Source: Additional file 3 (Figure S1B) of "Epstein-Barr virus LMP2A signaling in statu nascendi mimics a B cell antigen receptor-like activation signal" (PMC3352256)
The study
The authors use DT40 cells, a chicken B cell line, carrying a tamoxifen-activated Cre recombinase. Adding 4-hydroxytamoxifen (4-HT) removes a loxP-flanked cassette and switches on LMP2A, with no other viral signalling protein present. They ask what LMP2A does to B cell signalling during the first hours of its expression.

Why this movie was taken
It is one of two time-lapse movies (S1A and S1B) of calcium in living DT40 cells loaded with Fluo-3, a calcium dye (green, brighter when cytosolic calcium rises). The pair is presented as imaging of LMP2A-expressing cells. The available text does not say how S1A and S1B differ, so this file may show LMP2A-expressing cells or a comparison condition; whether anything was added during filming is also not stated. Single field of many cells, one green channel, no labels. Frame interval, duration and scale are not given.

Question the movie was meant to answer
How does the calcium signal of individual cells behave over time in this population?

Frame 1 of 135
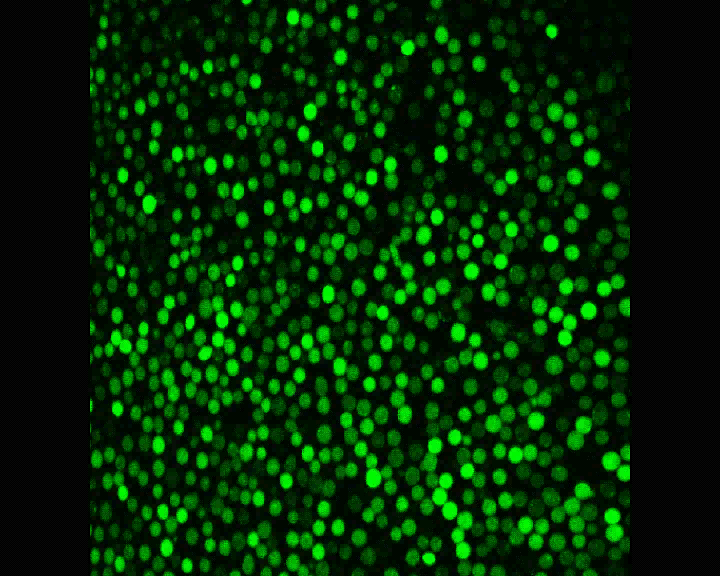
These are DT40 cells, chicken B cells that grow in suspension, so they have settled as a loose layer of separate round cells, and each one can be read as its own calcium reporter. A resting B cell keeps cytosolic calcium near 100 nM by pumping it into the ER and out across the plasma membrane. When the B cell receptor is engaged, Lyn and Syk act through BLNK to activate PLCγ2. The IP3 it makes opens ER calcium channels, and the emptied stores then trigger calcium entry through STIM1 and Orai. LMP2A carries an ITAM-like motif that, in other work, recruits Lyn and Syk, so it could drive this pathway without antigen or divert its kinases. The movie tests whether single cells hold calcium steady, spike or oscillate, though we don't know whether these cells express LMP2A.

At the start, the population is strongly uneven: a minority of cells has very bright Fluo-3 signal, many are intermediate and others are barely visible, often side by side. Bright cells are scattered, which argues against a wave passing through the layer. Some may already have raised calcium, but Fluo-3 is not ratiometric, so dye loading, cell health or focal height could give the same spread. Only changes within a cell over time will separate these.

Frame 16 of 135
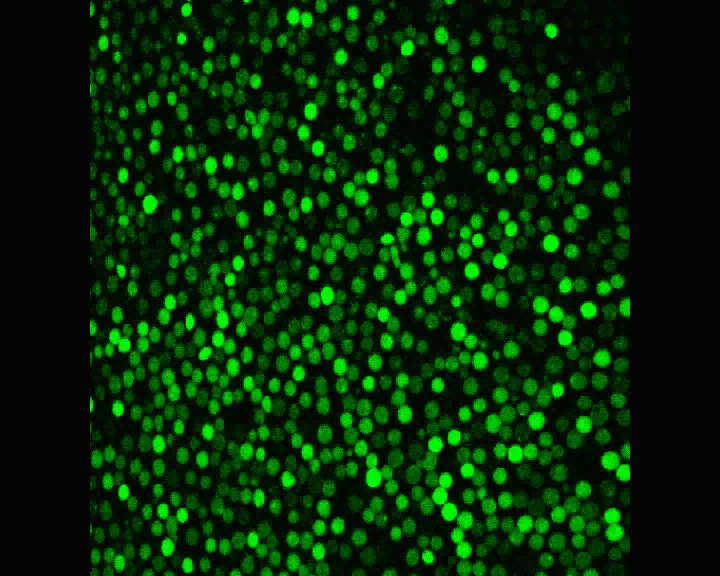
Individual B cells are already pulsing calcium, some more than once, while the population as a whole keeps its level. A small cell near the centre is bright through frame 9, dim at 10 to 12, bright again at 13 to 16. A round cell in the upper right peaks at frame 3, dims by 10 and partly recovers at 15 to 16. Both stay in place while the cells around them do not change, so repeated calcium rises explain them better than dye loading or a focal shift. About one in ten of the cells that can be followed pulses in this interval. A pulse this short probably means a burst of IP3-driven ER release that pumps clear before entry can sustain it.

Another cell, bright at the start, fades between frames 6 and 12 without leaving its place, as calcium clearance would do. The cell that appears near the central cluster by frame 6 is weaker evidence, because it starts as a small spot and enlarges as it brightens, so it may be settling into focus. Cells touching a responder mostly do not follow. Many of the brightest cells barely change, but they sit near the top of the display range, where a further rise would be hidden. There is no synchronous jump like that expected from an added agonist.

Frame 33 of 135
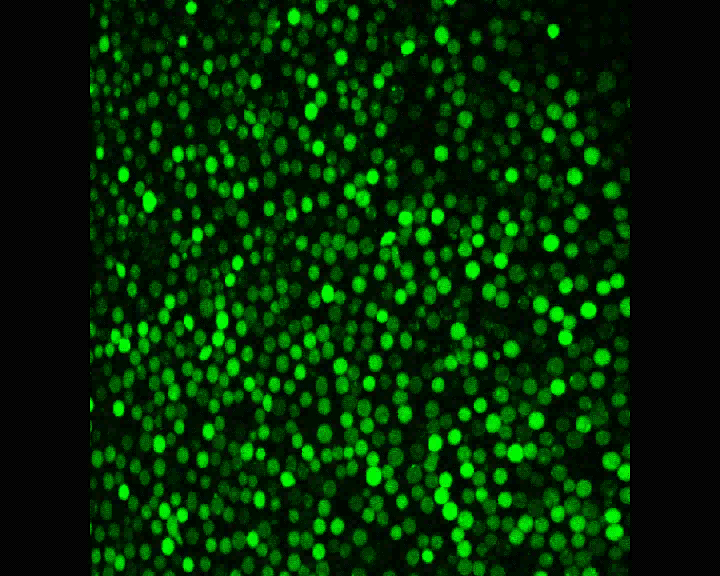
Repeated pulsing continues cell by cell, and slower rises run beside it. A cell close to the central cluster peaks at frames 16 and 22, dips between them and is low from 27 to 33. The round cell in the upper right fires again at 22 to 24. Each remains a visible round cell in place, so SERCA and plasma-membrane pumps probably return it toward resting calcium between bursts of IP3-driven release. Peaks often occupy only one or two successive images, so their true height and shape are not resolved.

Other cells hold a raised level. One in the upper layer jumps at frame 30 and is still high at 33 to 34, while one in the lower left climbs gradually from about frame 22 to 33. Slow or held rises would fit Orai entry outpacing clearance, although entry is not measured. Neighbours do not follow, which argues for cell-autonomous triggers.

A bright cell appears beside the elongated cell at frame 16, first as a compact round body, and is spindle-shaped by 18 to 19. With only faint signal there beforehand, it has probably settled or spread into focus rather than raised its calcium. The layer shows no synchronous response.

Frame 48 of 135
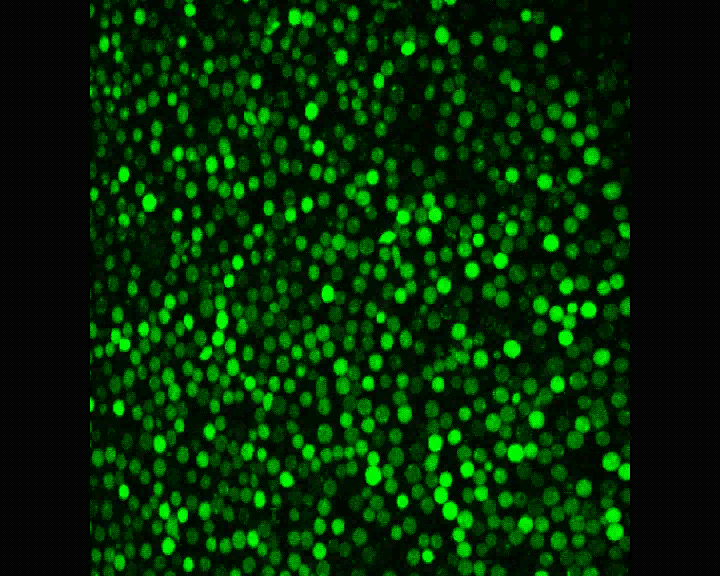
Single B cells keep raising and lowering calcium on their own schedules, and three kinds of rise now run side by side. On the right side of the layer, one intermediate cell brightens gradually from about frame 39 and is among the brightest by 48, and a cell at the top edge roughly doubles its signal between frames 37 and 43 and holds it. In contrast, the round cell in the upper right rises again at 46 to 48, the latest of several pulses. The small cell near the centre flashes at frame 45 and is dim in the next image. Slow, held rises would fit Orai entry outpacing clearance, and brief ones IP3-driven release that is quickly cleared; neither is measured here.

Across the layer, about one cell in eight pulses in this interval and nearly half of those do so more than once, so repeated signalling is a property of a minority of the cells.

Other cells fall: one bright cell above the central cluster is dim by about frame 42 but still in place, consistent with pumps restoring low calcium.

A small bright body appears between two bright cells at frame 36 and reaches its full size by 39. With no cell visible there at frame 30, settling into focus is the likelier explanation. Adjacent cells do not join in, and the layer still shows no common response.

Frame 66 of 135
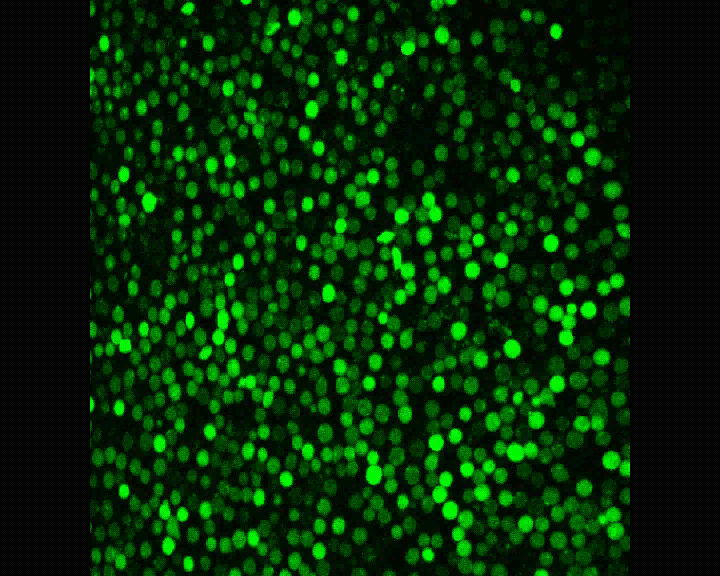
The B cells keep switching calcium state individually, and cells that were quiet now join in. A cell in the upper left, steady through frame 58, jumps at 60, falls back by 61 and rises again at 64 to 66, so its onset is a pair of pulses rather than one step. Another in the upper layer, high from 30 to 45, drops to its low level by 58, then returns in one image at frame 60 and is still high at 66: it is re-entering a raised state. Such abrupt onsets suggest that IP3-driven release has crossed a threshold, and holding the level afterwards probably needs Orai entry.

An elongated cell beside the central cluster stays fairly dim through frame 61, then brightens by frame 63 without moving or changing shape, so cytosolic calcium, rather than arrival in focus, best explains it. By contrast, a cell above the central cluster appears small at frame 57 and then enlarges as it brightens, suggesting settling into focus.

Falls continue: a bright cell in the upper right has lost its strong signal by frame 66 but remains as a dim round cell. With rises and falls side by side, the population shows no common response. Single cells clearly signal repeatedly, at irregular intervals.

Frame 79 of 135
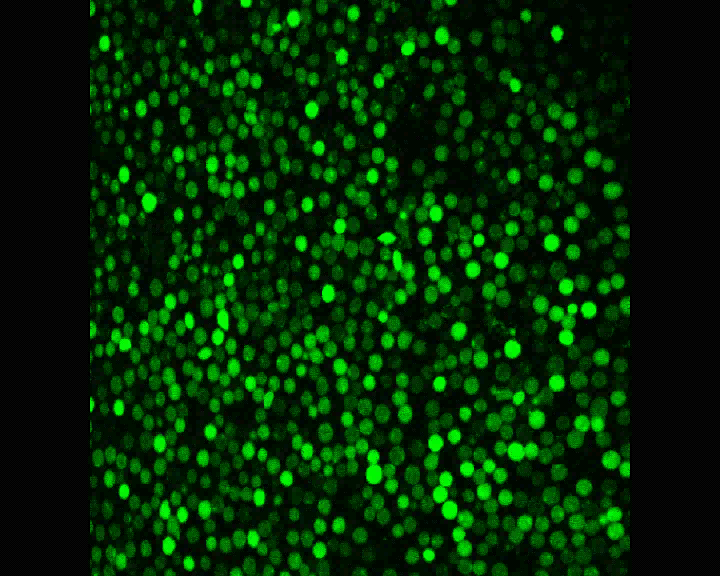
The clearest event is a repeat in a stationary cell. The upper-left cell that began pulsing at frame 60 sinks back to its starting level by 75, is at full brightness again at 76 to 78, and is lower by 79. Its position and size do not change and its neighbours stay level, so this is a new calcium rise. The interval between bursts could reflect SERCA refilling the ER and recovery of the IP3 receptors, although neither is measured. The elongated cell itself remains bright, so its rise near frame 63 was a plateau rather than a spike.

Falls are also conspicuous. A bright cell in the upper right dims in steps between frames 66 and 73 and stays in place as a dim round cell, consistent with calcium clearance overtaking release and entry. Another in the upper-middle layer is already fading by frame 70.

One loss is poor evidence of clearance. A bright cell above the elongated cell is intact at frame 78 but only a small spot at 79. Detachment, drift out of focus or membrane rupture with dye loss would explain it better.

At frame 78, a busy moment, only about 4% of the cells peak together, so the population shows no synchronized response.

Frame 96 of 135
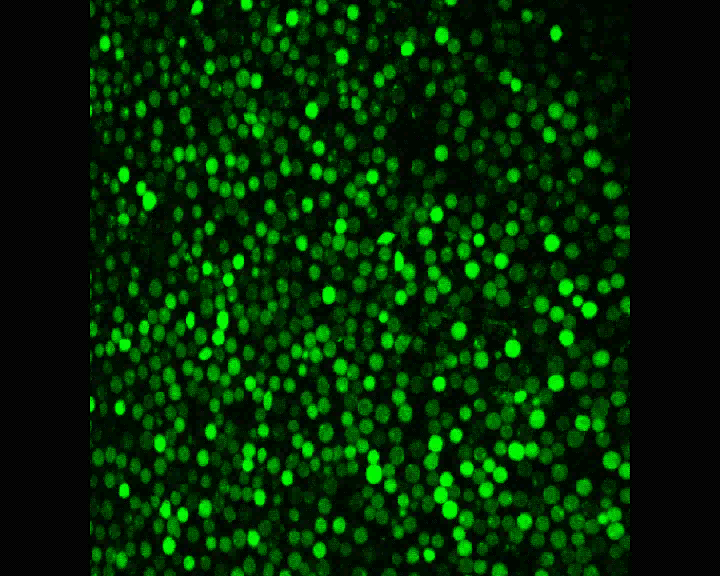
Brief calcium pulses dominate, and several cells fire more than once within the interval. The upper-left cell peaks at frame 81 and again at 85 to 88, adding to its earlier bursts. A stationary cell at the edge of the sparse area in the upper middle peaks at frames 82, 91 and 96, weakening between. Near the central cluster, another is bright at frame 93 and dim again by 94. Rapid pulses that return fit short bursts of IP3-driven release, with SERCA and plasma-membrane pumps restoring low calcium before entry sustains a plateau. The elongated cell still holds its high signal, so pulsing and steadily raised cells coexist.

Above the central cluster, one B cell brightens at frame 82 and the cell touching it by frame 85, without changing position. The first is dim by 88, but the second rises again at 91 on its own and is dim by 93. That separation weakens the case for communication between them, and coincidence is the simpler reading.

Taken with the earlier intervals, a minority of these cells clearly pulse repeatedly. Their intervals vary, so this is irregular repetitive spiking rather than a steady rhythm, and the population remains unsynchronised.

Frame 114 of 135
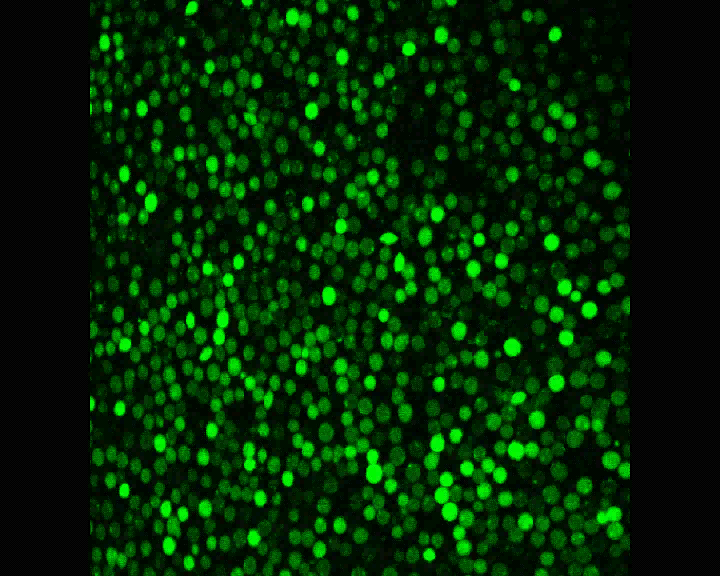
The B cells keep pulsing one by one, with the same cells returning. The upper-left cell, quiet at frame 96, fires at 99, is low from 102 to 106, then peaks at 108 and 111 before falling by 114. The touching cells above the central cluster now fire apart: the first at frames 97 to 99 and again at 109, the second more weakly at 105. Such repeats could come from IP3-driven release followed by SERCA refilling of the ER. Round neighbours in the same focal plane do not brighten with them, so a focus shift is unlikely. Another upper-left cell also peaks at 99 and 108, but with separate quiet stretches elsewhere in the layer there is no sign of a shared drive.

A cell left of the central cluster rises by frame 102, holds through 108 and has weakened by 114, a slower transient perhaps prolonged by calcium entry. The stationary cell at the edge of the sparse area has stopped pulsing and stays low after about frame 100, so a bout of spiking can end. Another in the lower right falls in place. The elongated cell stays high, and the population remains unsynchronised.

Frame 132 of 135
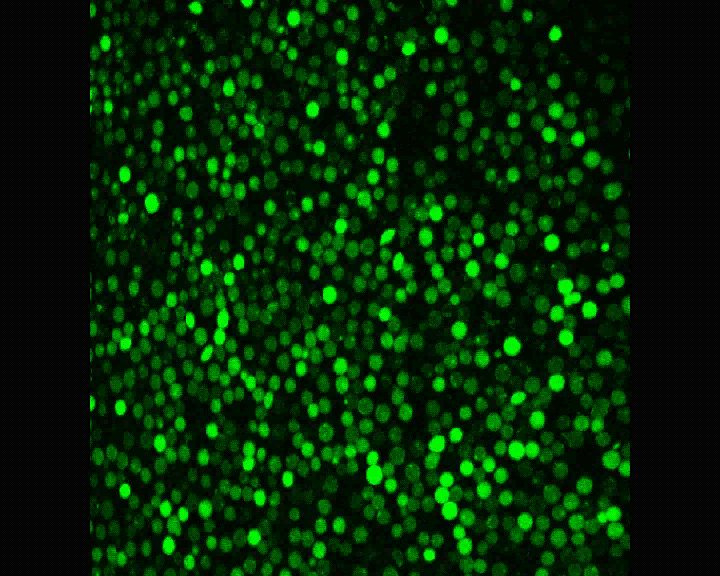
The B cells keep changing calcium one at a time, and some that look maintained are in fact firing in quick succession. At the left edge of the sparse area, a stationary cell peaks at frames 117, 121, 126 to 129 and 132, and is dim at 120, 123 to 124 and 130. Its calcium is therefore cleared and raised again several times, as repeated IP3-driven release with SERCA refilling would do, rather than held by steady Orai entry. A cell a little below and to its left brightens around 126 and weakens only slowly by 132, its second broad transient. That slower shape more plausibly includes entry.

In the upper right, a cell that was dim for many frames rises in steps from 115, is bright by 121, dips at 130 and peaks again at 132. Cells can thus leave a long quiet period and start pulsing. The upper-left repeater fires at 121, 126 and 132.

The elongated cell stays high, and its spindle-shaped neighbour turns without losing signal, so shape change need not alter calcium. A small bright cell in the right-hand cluster becomes two-lobed at about 126 to 127; blebbing or a second body settling there are possible. The population remains unsynchronised.

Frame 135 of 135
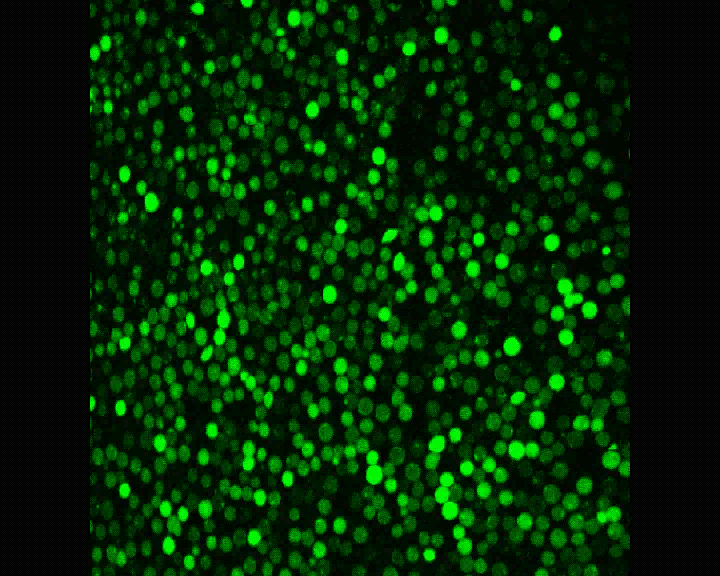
The B cells end the movie still pulsing, each on its own schedule. The cell at the left edge of the sparse area drops in place by frame 133, the end of the latest in its series of pulses. Just below it, one of the touching pair above the central cluster flares to near the top of the range at frame 135, while its partner stays low, so the two are again out of step. In the upper right, two nearby cells drop by frame 133. Both have pulsed repeatedly before, remain visible and stay in place, so clearance by SERCA and plasma-membrane pumps is likelier than cell loss. Their shared timing may be coincidence, and too few images remain to show whether either rises again.

The elongated cell keeps its plateau. Overall, a minority of single cells show repeated, irregular calcium pulses, others show one slow transient or a plateau, and most show no clear pulse. The repeated pulses fit cycles of ER release and refilling, but release and entry were not measured. There is no population synchrony and no fixed rhythm. The condition of these cells is unstated, so none of this can be assigned to LMP2A from this movie alone.

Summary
DT40 B cells set cytosolic calcium by balancing IP3-driven ER release and Orai entry against SERCA and plasma-membrane pumps. LMP2A could feed this pathway by recruiting Lyn and Syk through its ITAM-like motif [PMC6106053], but Fluo-3 reports only the calcium outcome. From the first frames, a minority of cells pulse repeatedly while staying in place beside unchanged neighbours. One upper-left cell is steady to frame 58, then fires at 60, 64, 76–78, 81, 85–88, 99, 108, 111, 121, 126 and 132. A cell at the left edge of the sparse area peaks at 117, 121, 126–129 and 132. Most pulses last only one or two images, as bursts of ER release cleared by pumps would. Other cells rise slowly (top edge, 37–43), make broad transients (left of the central cluster, 102–108) or hold a plateau (the elongated cell, 63 to the end). Most cells show no clear pulse, though the brightest are near the display ceiling. Neighbours mostly do not follow a responder, so the triggers are probably internal to each cell. Release and entry were not measured separately.

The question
The movie answers this well for timing, less well for amount. Of 614 cells followed in place, 178 pulsed at least once (a rise of at least half the cell's own baseline), 101 pulsed three or more times and 436 showed no clear pulse. Pulsing continued throughout without a population-wide jump. At no moment did more than about 4% of cells peak together, close to the number expected by chance. Intervals within a cell varied by about 60% of their mean, so this is irregular repetitive spiking rather than a fixed rhythm. Without a frame interval, frequencies cannot be given, and single-wavelength Fluo-3 leaves absolute calcium unknown. The companion movie (S1A) is dimmer and much quieter: by the same rule 75 of 403 cells pulsed and only 8 did so three or more times. The two populations therefore behave differently, as they might if only one expressed LMP2A, but the files do not say which is which, and dye loading, drift or culture condition could contribute.

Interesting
1. Repeat pulsers are unevenly distributed: among cells of intermediate brightness, about 40% in the top quarter of the field pulse three or more times, against about 10% in the bottom half. Local density, attachment or uneven switching-on of LMP2A might cause this, or uneven focus and dye signal might. An LMP2A reporter imaged beside a ratiometric calcium dye over several fields would separate these.

2. Two neighbouring cells near the centre are spindle-shaped and bright. The elongated one was already elongated but dim at frame 1, so its calcium rose at 63, after its shape was set. The other appeared at frame 16 as a compact bright body and was spindle-shaped by 18–19, so it probably settled or spread there already bright. Attachment or stress might promote calcium entry. Confidence is low with two cells; blocking Orai and adding a membrane dye and viability stain would test it.

3. About 50 cells stay near the display ceiling throughout. They could hold high calcium, carry more dye or be unhealthy, and pulses in them would be hidden. Lower gain and ratiometric Indo-1, calibrated with ionomycin and EGTA, would separate these.

